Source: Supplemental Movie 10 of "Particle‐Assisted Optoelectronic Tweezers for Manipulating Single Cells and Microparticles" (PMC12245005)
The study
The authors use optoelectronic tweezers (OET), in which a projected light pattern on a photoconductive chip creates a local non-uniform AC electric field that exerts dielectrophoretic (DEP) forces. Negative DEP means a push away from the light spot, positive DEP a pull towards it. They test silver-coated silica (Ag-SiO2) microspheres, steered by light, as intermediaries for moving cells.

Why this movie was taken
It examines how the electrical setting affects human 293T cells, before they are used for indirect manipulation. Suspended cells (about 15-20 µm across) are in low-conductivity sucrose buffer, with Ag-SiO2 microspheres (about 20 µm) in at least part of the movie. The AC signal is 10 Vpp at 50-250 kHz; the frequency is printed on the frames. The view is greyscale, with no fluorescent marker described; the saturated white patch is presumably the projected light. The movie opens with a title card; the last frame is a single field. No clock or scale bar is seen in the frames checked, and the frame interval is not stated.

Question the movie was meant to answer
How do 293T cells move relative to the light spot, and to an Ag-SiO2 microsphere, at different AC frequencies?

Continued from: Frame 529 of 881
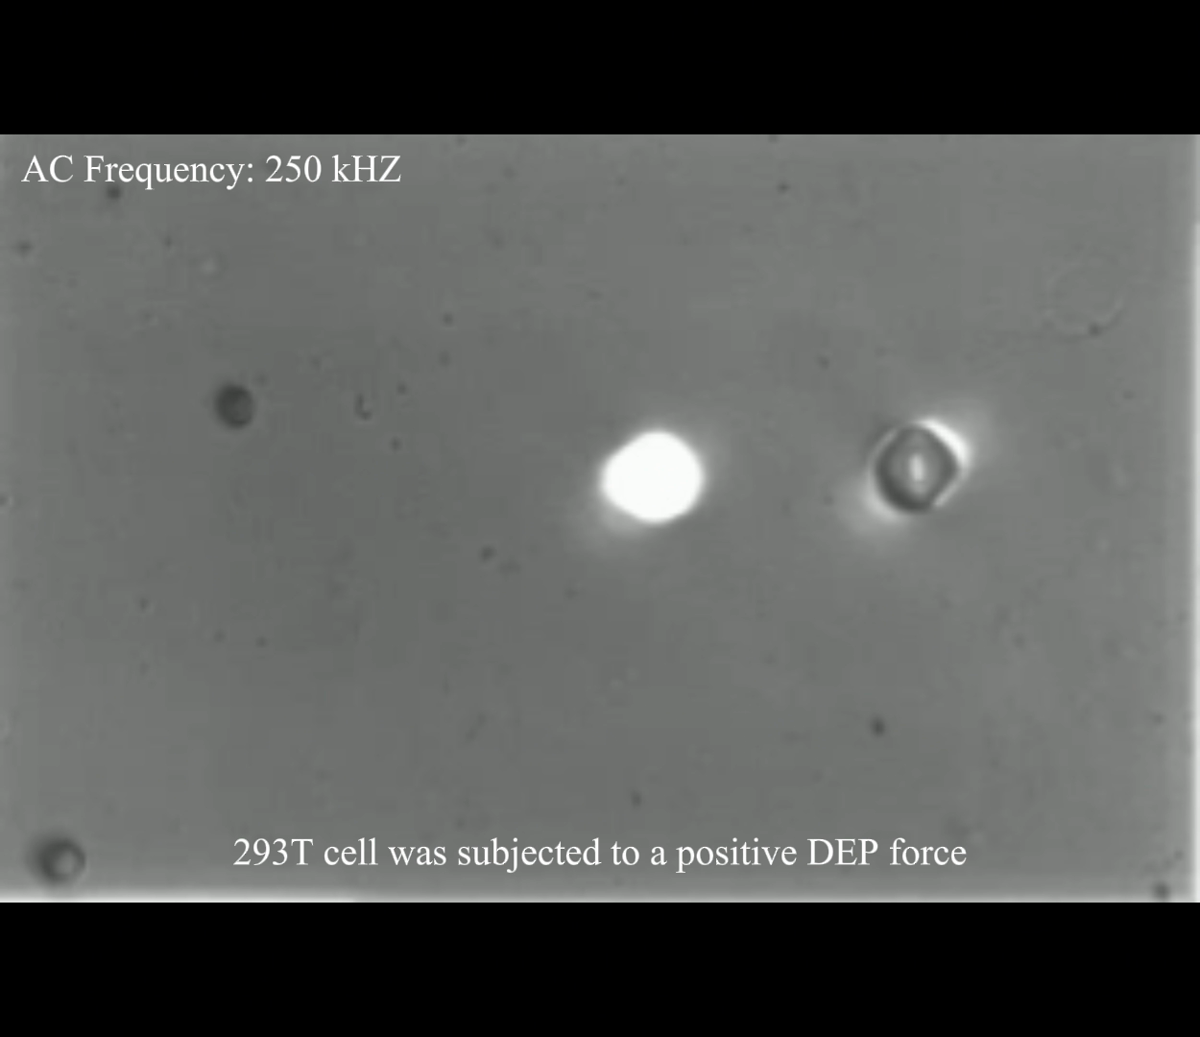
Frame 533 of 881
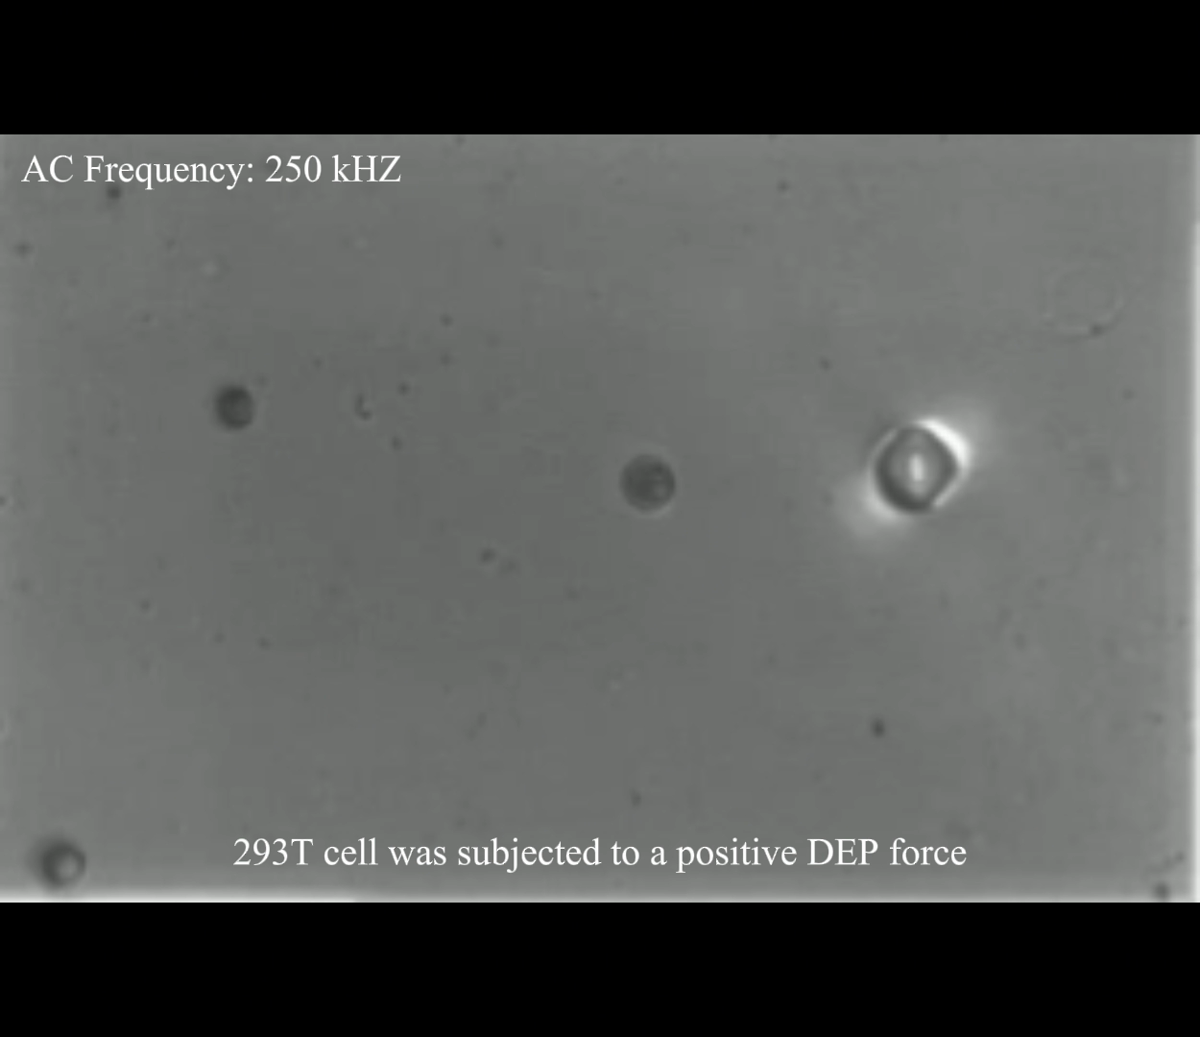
The 293T cell has been released from the light trap, and its position confirms that positive DEP had drawn it inside the spot. With the spot gone, the cell lies wholly within the area it covered, only slightly off centre toward the trailing side. This turns the last note's inference into observation and contrasts with 50 kHz, when switching off the light exposed no cell beneath it. The small offset could mean centring was incomplete or that the field inside the spot was too even to pull the cell further.

The chip beneath has probably become resistive again, collapsing the local gradient although the label still reads 250 kHz. The cell shows no clear drift so far, but the interval is too short to judge its response to release.

The uncovered cell is round and smooth-edged, without obvious blebbing, swelling or lysis. That fits capacitive current crossing an intact membrane, although subtle permeabilisation would not show. The microsphere and distant cells hold position.

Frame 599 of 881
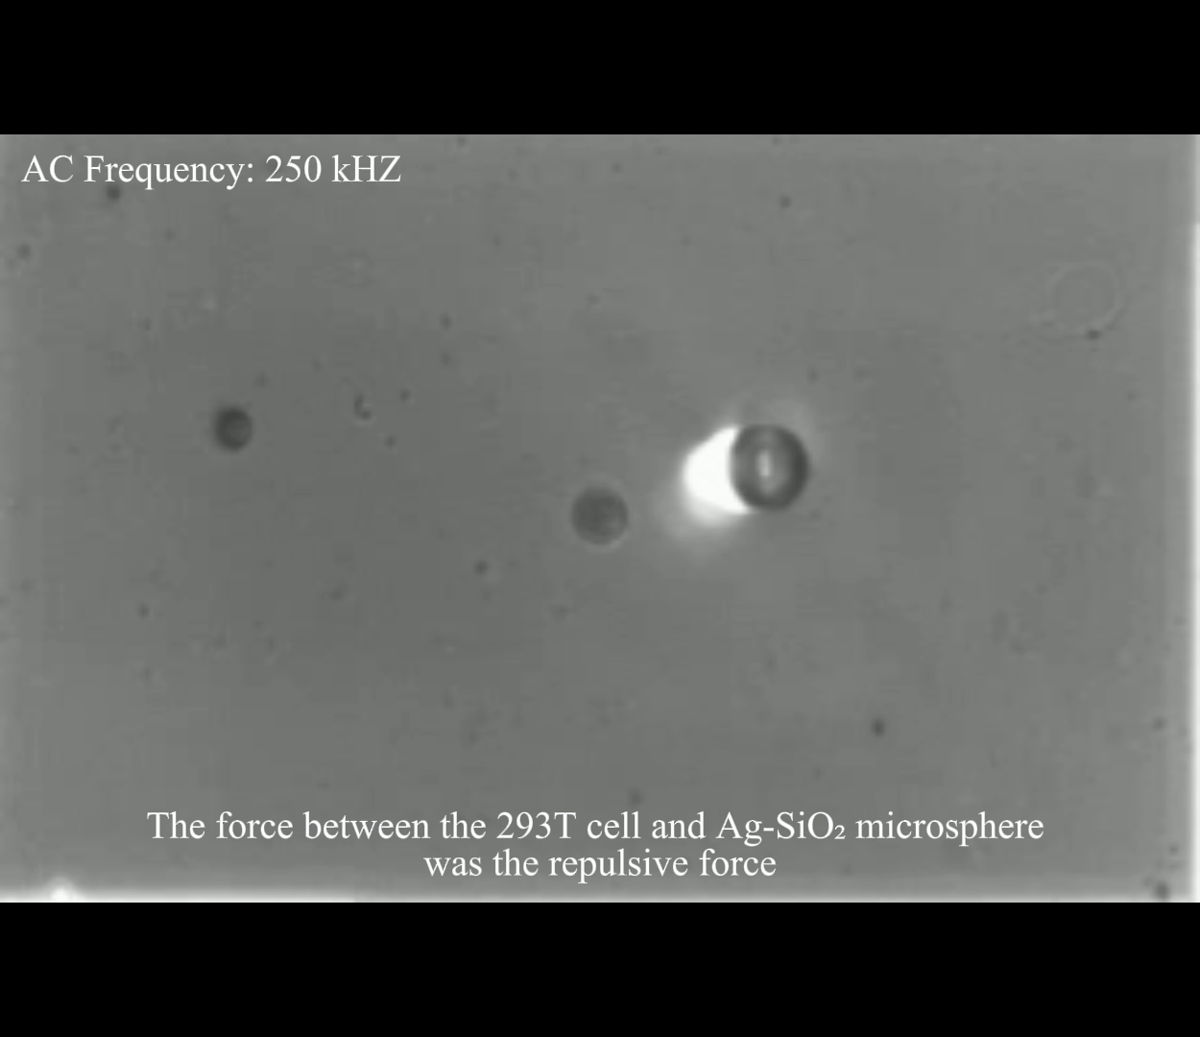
At 250 kHz the 293T cell now retreats from the approaching Ag-SiO2 microsphere, although light alone had drawn it in at this frequency. After release it barely drifts. Once the light-led microsphere advances, the cell speeds up away from it, moving about one diameter in total and leaving roughly two between them.

Probably, the cytoplasm's exposure to the field gives the cell a dipole parallel to the microsphere's. Side by side, parallel dipoles repel (PMC6190311); equivalently, a positive-DEP cell leaves the weakened field beside the microsphere. This reverses the opposite-dipole attraction inferred at 50 kHz and fits the authors' caption.

The light faces the cell from about one diameter away, so its attraction is apparently outweighed. However, liquid displaced by the moving microsphere could also push the cell, and a retreat preceded contact at 50 kHz too. The small distant cell shares some sideways drift but not the main movement along the microsphere's path.

Meanwhile the distant cell by the bright edge strip completes its quickening approach, enters the strip and lights up as the first cell did in the spot, then stays there. That makes positive DEP at 250 kHz probable in a second cell. The first cell stays round, without visible blebbing.

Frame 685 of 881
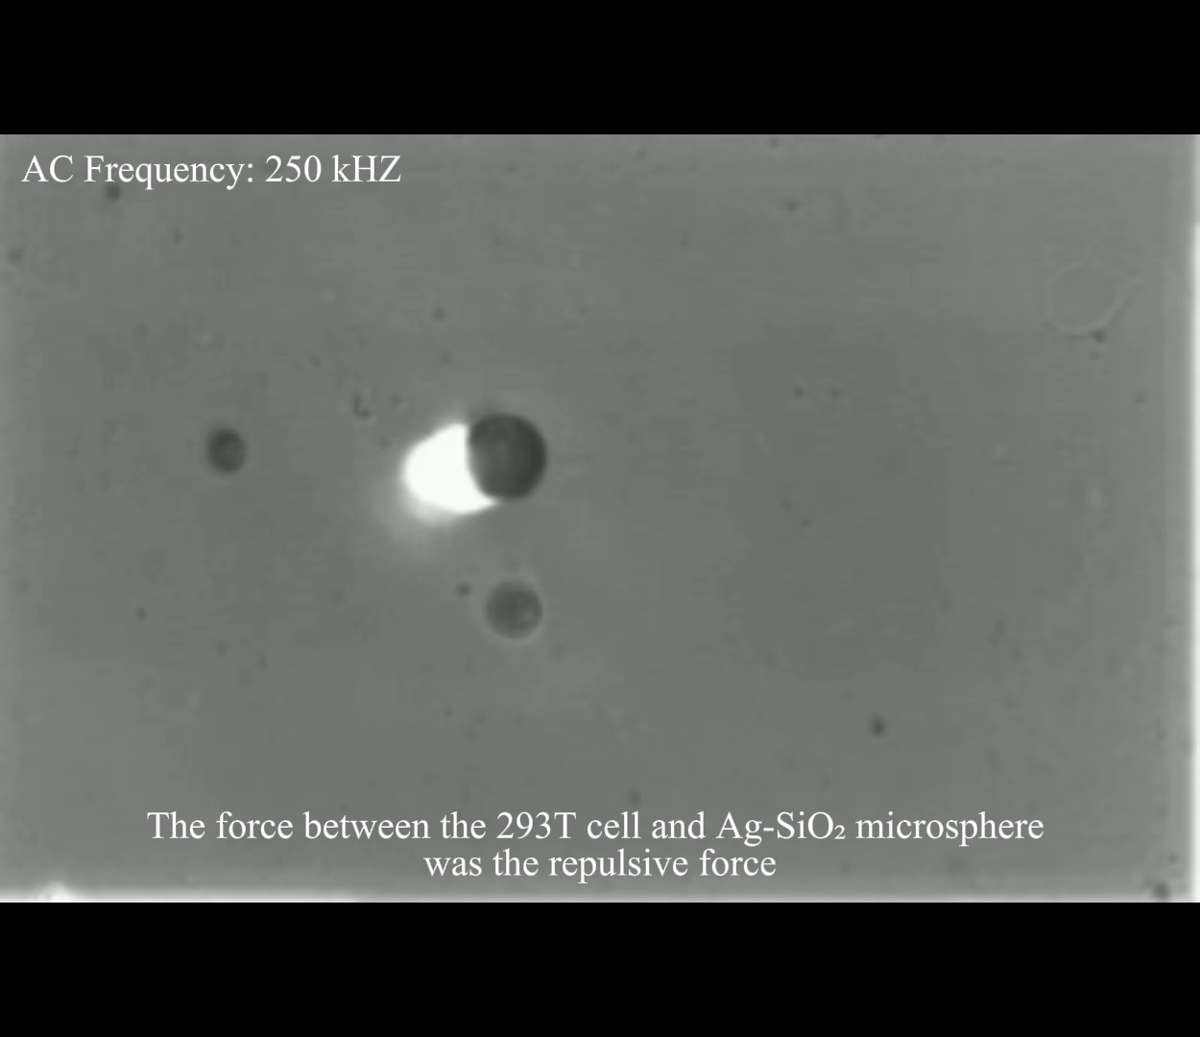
At 250 kHz the 293T cell keeps yielding to the Ag-SiO2 microsphere without contact, as expected if its polarised cytoplasm gives it a dipole parallel to the microsphere's. It first retreats mainly ahead of the microsphere. As the faster microsphere begins to pass, the cell's path turns sideways, and it finally moves almost straight away. It travels just over two diameters, while the gap narrows to about one and a half diameters and then holds. At 50 kHz the same approach ended in contact and towing.

The light comes within little more than half a diameter, yet the cell is not captured, so repulsion probably outweighs that attraction. A fine particle beside the cell's path moves only about half a cell diameter, much like the smaller distant cell. This weakens my earlier alternative that displaced liquid pushes the cell, although flow varies with height and shared drift adds to its sideways travel. The cell stays round without visible blebbing, giving no sign of gross damage.

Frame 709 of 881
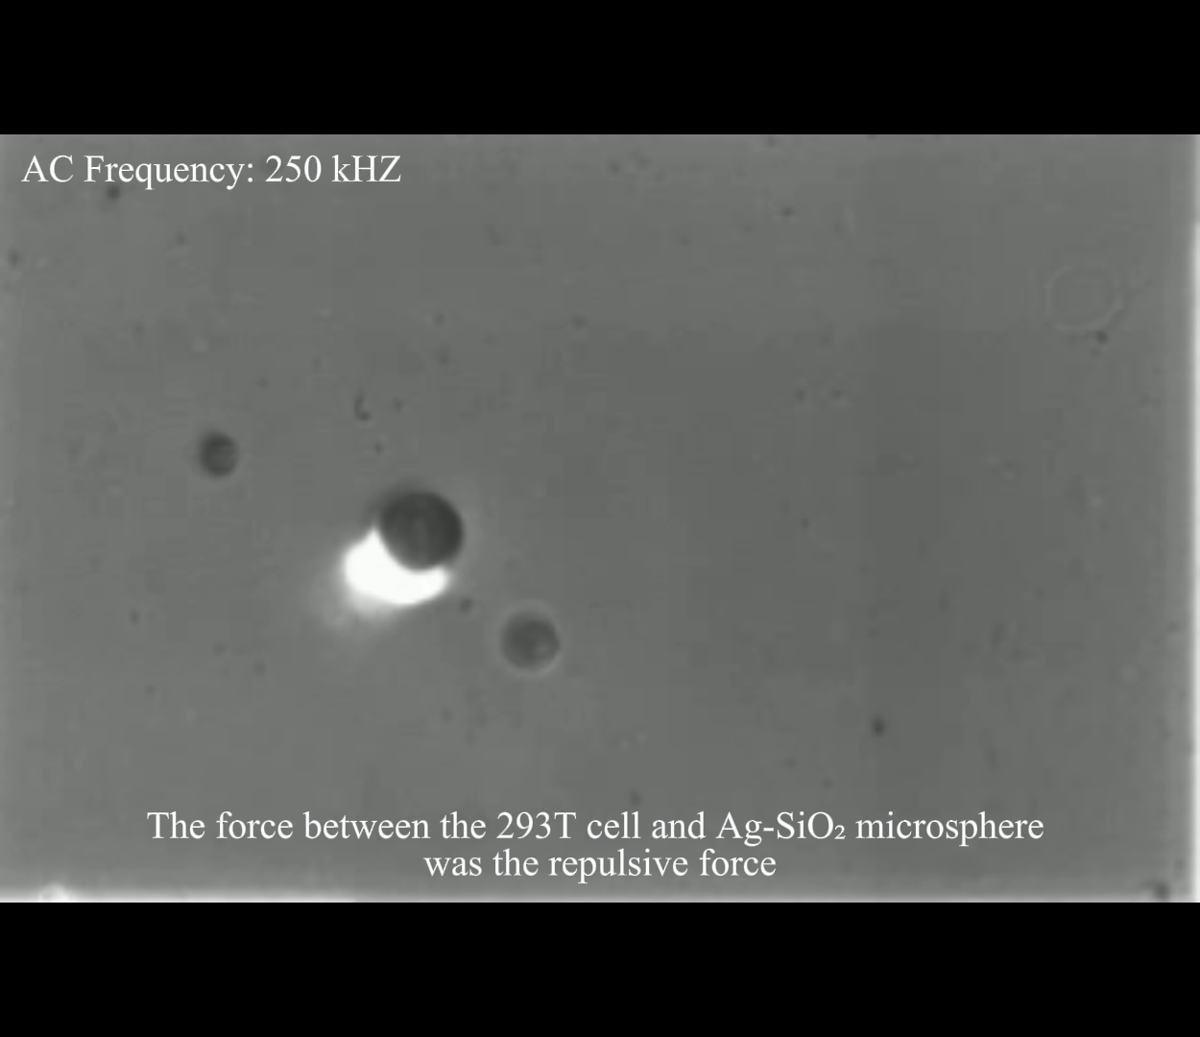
The 293T cell's repulsion from the Ag-SiO2 microsphere now looks like a central force, acting along the line joining them. The light-led microsphere travels about two cell diameters around the cell. The cell at first moves straight away, then turns increasingly sideways as the microsphere swings to its other flank. It yields only about two-thirds of a diameter and the gap stays near one and a half diameters, because most of the microsphere's path runs across that line rather than toward the cell.

Parallel induced dipoles at 250 kHz would probably produce this, with capacitive current still polarising the cytoplasm. Displaced liquid fits less well: the cell's sideways step opposes the microsphere's sideways motion, and the fine particle between them moves less than half as far as the cell. A contribution from local flow remains possible. The small distant cell drifts slightly the other way, arguing against bulk current. The cell stays round, without visible blebbing.

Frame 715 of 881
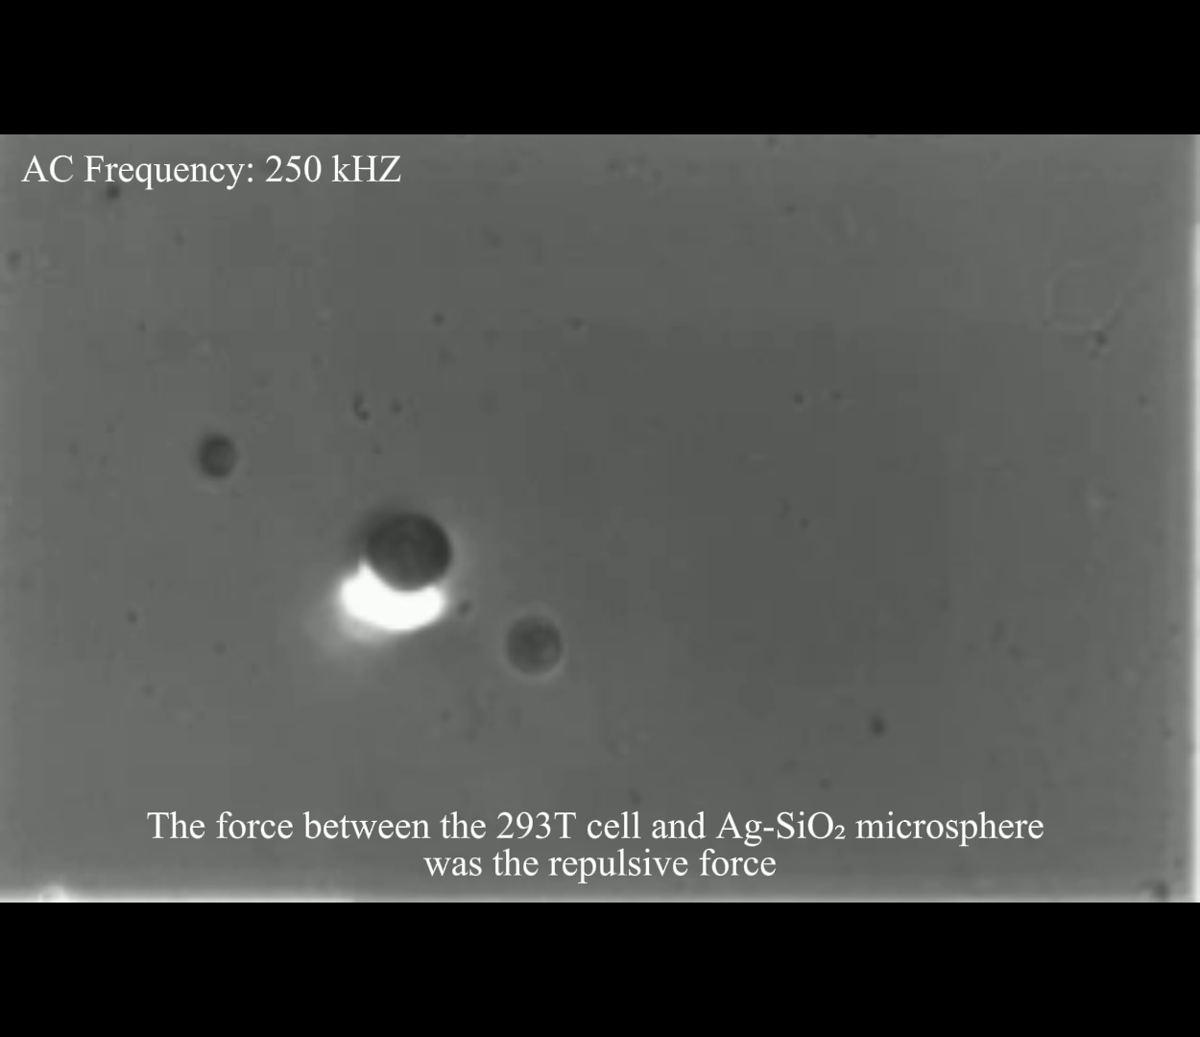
The 293T cell yields only about a tenth of its diameter, probably because the Ag-SiO2 microsphere is moving mostly around it rather than towards it. The light-led microsphere shifts by nearly half a cell diameter, but only about a quarter of that step points at the cell. The cell edges away roughly along the line joining them, and the gap stays near one and a half diameters. This modestly supports the central repulsion proposed earlier for parallel induced dipoles at 250 kHz, although the cell's step is barely above frame-to-frame jitter.

The fine particle between them, closer to the microsphere than the cell is, hardly moves and does not follow the cell outward, so displaced liquid again fits less well. The small distant cell also stays almost still. The light is still about one diameter from the cell and does not visibly draw it in. The cell remains round without visible blebbing.

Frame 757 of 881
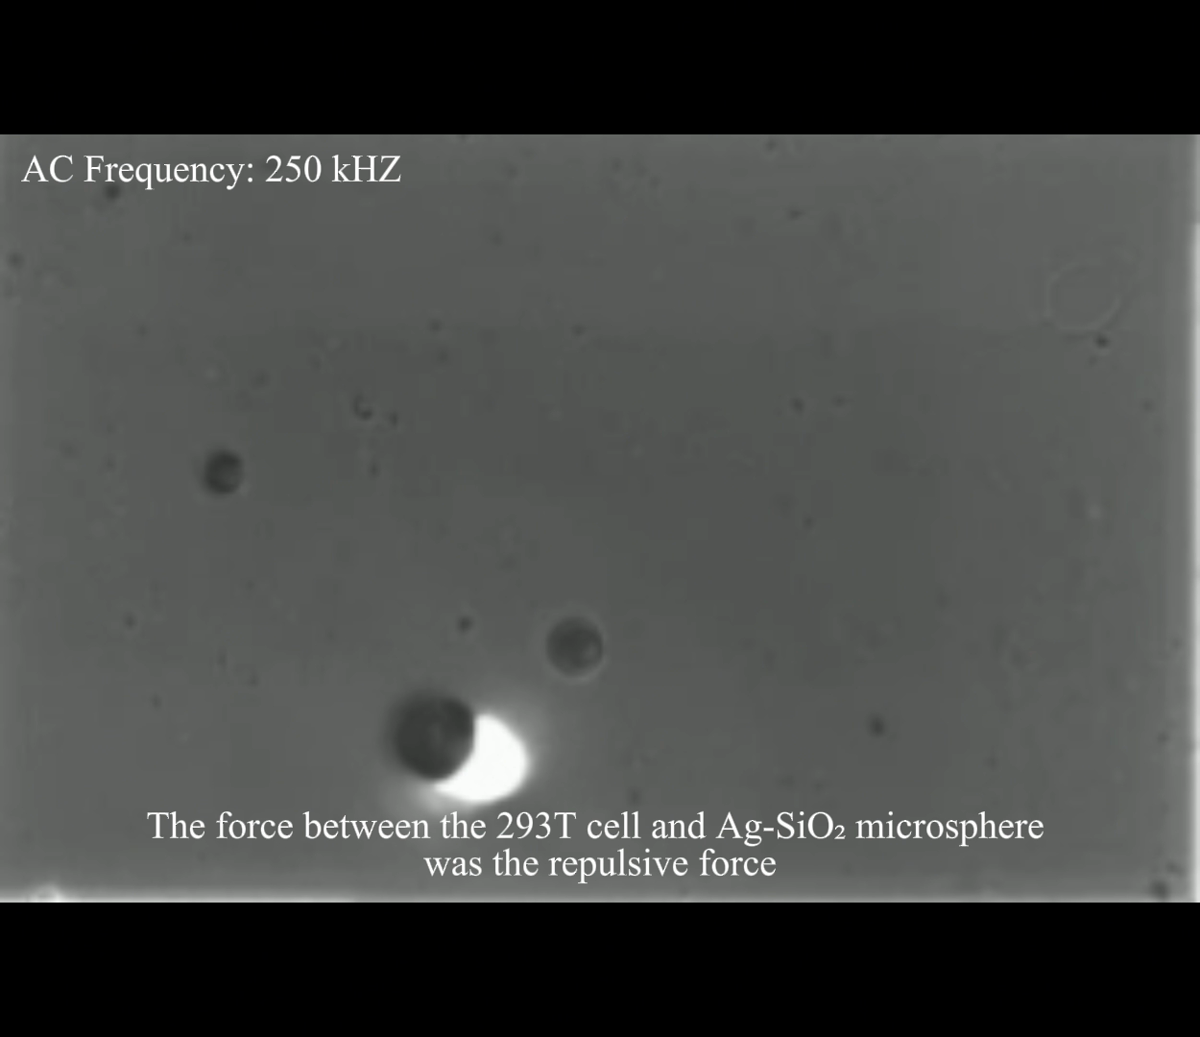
The 293T cell's path bends around the passing Ag-SiO2 microsphere, as expected of a repulsion along the line joining them. While the light-led microsphere passes by more than three cell diameters, the cell yields only about two-thirds of a diameter, mostly straight outward. It first also edges slightly in the microsphere's travel direction, then turns back once the microsphere has drawn level and passed. The gap never closes, ending slightly wider at about 1.7 diameters.

This small but progressive turn strengthens the parallel-dipole reading: at 250 kHz, capacitive current through the membrane probably still lets the cytoplasm polarise. It also weakens the displaced-liquid alternative. The fine particle beside the cell shifts about a third of a cell diameter along the microsphere's path, and the small distant cell similarly, suggesting some drag or drift, but the particle gains no outward motion and does not turn back.

As the light swings towards the cell's side, still over a diameter away, it draws no visible approach. The cell stays round without blebbing.

